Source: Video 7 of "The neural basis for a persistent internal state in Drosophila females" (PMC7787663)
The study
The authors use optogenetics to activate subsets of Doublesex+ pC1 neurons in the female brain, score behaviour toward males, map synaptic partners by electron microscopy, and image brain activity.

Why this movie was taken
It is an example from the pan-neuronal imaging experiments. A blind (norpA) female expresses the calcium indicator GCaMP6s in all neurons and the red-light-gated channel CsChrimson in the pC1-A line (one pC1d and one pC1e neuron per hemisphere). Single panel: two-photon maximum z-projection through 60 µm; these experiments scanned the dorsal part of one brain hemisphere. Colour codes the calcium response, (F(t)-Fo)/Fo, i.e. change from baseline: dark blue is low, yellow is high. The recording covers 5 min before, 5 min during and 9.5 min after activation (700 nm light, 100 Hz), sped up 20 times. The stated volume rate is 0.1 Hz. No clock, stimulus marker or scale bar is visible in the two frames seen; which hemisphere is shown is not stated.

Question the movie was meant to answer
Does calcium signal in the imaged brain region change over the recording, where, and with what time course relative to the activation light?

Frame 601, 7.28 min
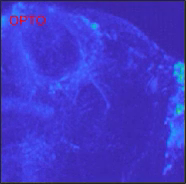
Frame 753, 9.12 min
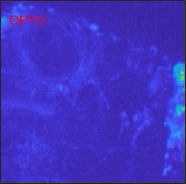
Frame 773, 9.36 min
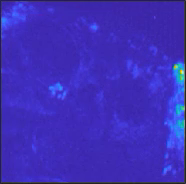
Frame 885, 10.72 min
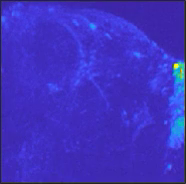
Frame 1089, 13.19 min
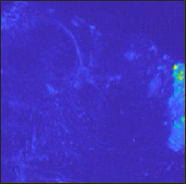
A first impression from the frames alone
After light-off only one arc of the ring keeps its signal, and it narrows to a smooth thin fibre. Under light the whole ring, the long band and the junction carry signal. After the light goes off, the opposite arc and band stay low, while the junction-side arc and its process return and persist for minutes. At 10.02 to 12.81 min the arc is a meshwork around a tract, and by 13.19 to 13.36 min it is mainly a single smooth curved line. That asymmetry suggests the activity that outlasts the drive is confined to a particular fibre bundle, not left over everywhere as slowly clearing calcium. GCaMP6s is known to clear in seconds. Recurrent excitation, for instance through the reported pC1d and aIPg reciprocal connections, is one inference. Persistent firing of pC1-A themselves is another. The narrowing may be partly a depth change.

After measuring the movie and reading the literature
Part of a brain ring quiets, then restarts
In one female fly, when the light driving a few brain cells goes off, signal in a responding ring of brain tissue falls most of the way to rest within about 15 seconds, and then one side of the ring comes back and stays raised for about three minutes while the opposite side stays low.

This rests on one fly and one light-off. No control fly, second pan-neuronal fly or structural channel is available, so cause and cell identity are untested.

Under light, the two sides of the ring respond alike: the junction-side arc is never 1.5 times the opposite arc (0 of 53 volumes). Afterwards it always is, in 42 of 42 volumes over about three minutes. It settles at 66% of its driven level, the junction at 69% and the process at 73%, but the opposite arc at 17% and the band at 26%. Three windows in the same movement state agree. The split is graded rather than sharp: the dorsal ring keeps 42-49% and the dark core recovers to 48%. Later than frame 1105 the contrast holds in only 18 of 68 volumes, when movement dominates.

The arc does not keep its signal; it loses and regains it. It is below 0.06 in all three volumes just after the label ends and in none of the other 163 volumes measured (53 light, 42 post-light, 68 late). It is half-way back about 22 s after label-off. Slow calcium clearance cannot rise. A cluster beneath the ring peaks during the gap, so the image has not simply dimmed.

Movement is the main rival. The brain shifts at light-off, and the arc covaries with the surface-rind marker (r = 0.81). Against it, two of two later episodes with the same deep landmarks show no dip, seven matched light volumes show none, and the trough lies about ten residual SD below what the markers predict. Only one post-light volume matches on both markers, so the test is thin.

The narrowing is not supported: ridge width does not change with time (r = -0.08) and follows movement, although the thinnest profiles do fall near frames 1075-1090.

The paper already maps persistent and transient responses separately. Its Fig 7D type 3 mean and some traces in Fig 8 and Fig 8-supplement 1 fall at light-off and rise again over minutes, without discussion in the passages read. Video 8 shows persistence but no dip in 0 of 5 ROIs. The movie ring also seems to lie dorsomedial to the junction, not where the paper's named pC1 ring lies. A later study found pC1d and aIPg responses time-locked when driven singly, which weakens the recurrent-loop inference.

Verdict: selective persistence, seen in one fly, is known in kind. The fast silence-then-return is the possible addition. The check is to align ROI traces from all pC1-A flies to light-off, with tdTomato as movement control.

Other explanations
1. Slow calcium/indicator clearance: about 0.05. Signal falls to 0.048 and then rises to 0.116 without drive.
2. Movement/depth change producing the trough: about 0.3. For: rind low and deep landmarks visible at frames 751-776; arc-rind r = 0.81; the matched control has only 1 post-light volume. Against: the rind is equally low with a bright arc at frames 345-400 and 826-862; 2 of 2 later landmark episodes show no arc dip (0.128 vs 0.122; 0.115 vs 0.110), and 7 of 7 doubly matched light volumes do not dip.
3. Stimulus-light leak: <0.05. Outside-tissue signal about 0.003 with light on and off.
4. Real narrowing onto one fibre: about 0.1. Width follows the movement marker.
5. pC1d-aIPg recurrence as cause: untested here; disfavoured by PMC12296262 for single-type stimulation, which did not image aIPg or pC1d under pC1d+e co-drive in the passages read.
6. Persistent pC1 firing: compatible with Fig 8A-B and Video 8, but 0 of 5 Video 8 ROIs dip.

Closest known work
Nearest: PMC7787663 (source, opened). Same experiment; persistent versus transient maps, and mean or example traces with slow fall-then-rise. Left as new: in one fly, the split within one ring and a return with half-time of about 20 s after near-silence.
PMC12296262 (opened in part): 30 s and 5 min stimulation of pC1d or aIPg; responses time-locked, tau about 5-20 s for the 30 s case; pC1d-aIPg links not required for persistence of aggression. Same circuit; drives single types and reports no ring map in the passages read.
Abstract openings only, not opened: PMC7787668 (aIPg and pC1d in female aggression), PMC4749567 (P1 persistent state in males), PMC5800849 (persistent activity in a courtship-memory circuit).
Seven searches returned no title or opening on a post-light dip and rebound in this tissue; the search covers only titles and abstracts.

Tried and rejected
Narrowing to one fibre: width tracks the movement marker. Global dimming: a nearby cluster brightens. Landmark/depth event as cause: 2 of 2 later episodes lack a dip, but the double-matched post-light test has only 1 volume, so movement is weakened, not excluded. Light leak: flat background. Repeat in Video 8: 0 of 5 ROIs dip. Signal after frame 1105 not relied on: contrast in 18 of 68 volumes, arc-rind r = 0.94. Earlier draft equated the movie ring with the paper's named pC1 ring: withdrawn after Fig 3. A registration attempt crashed in a check and was redone in a check.

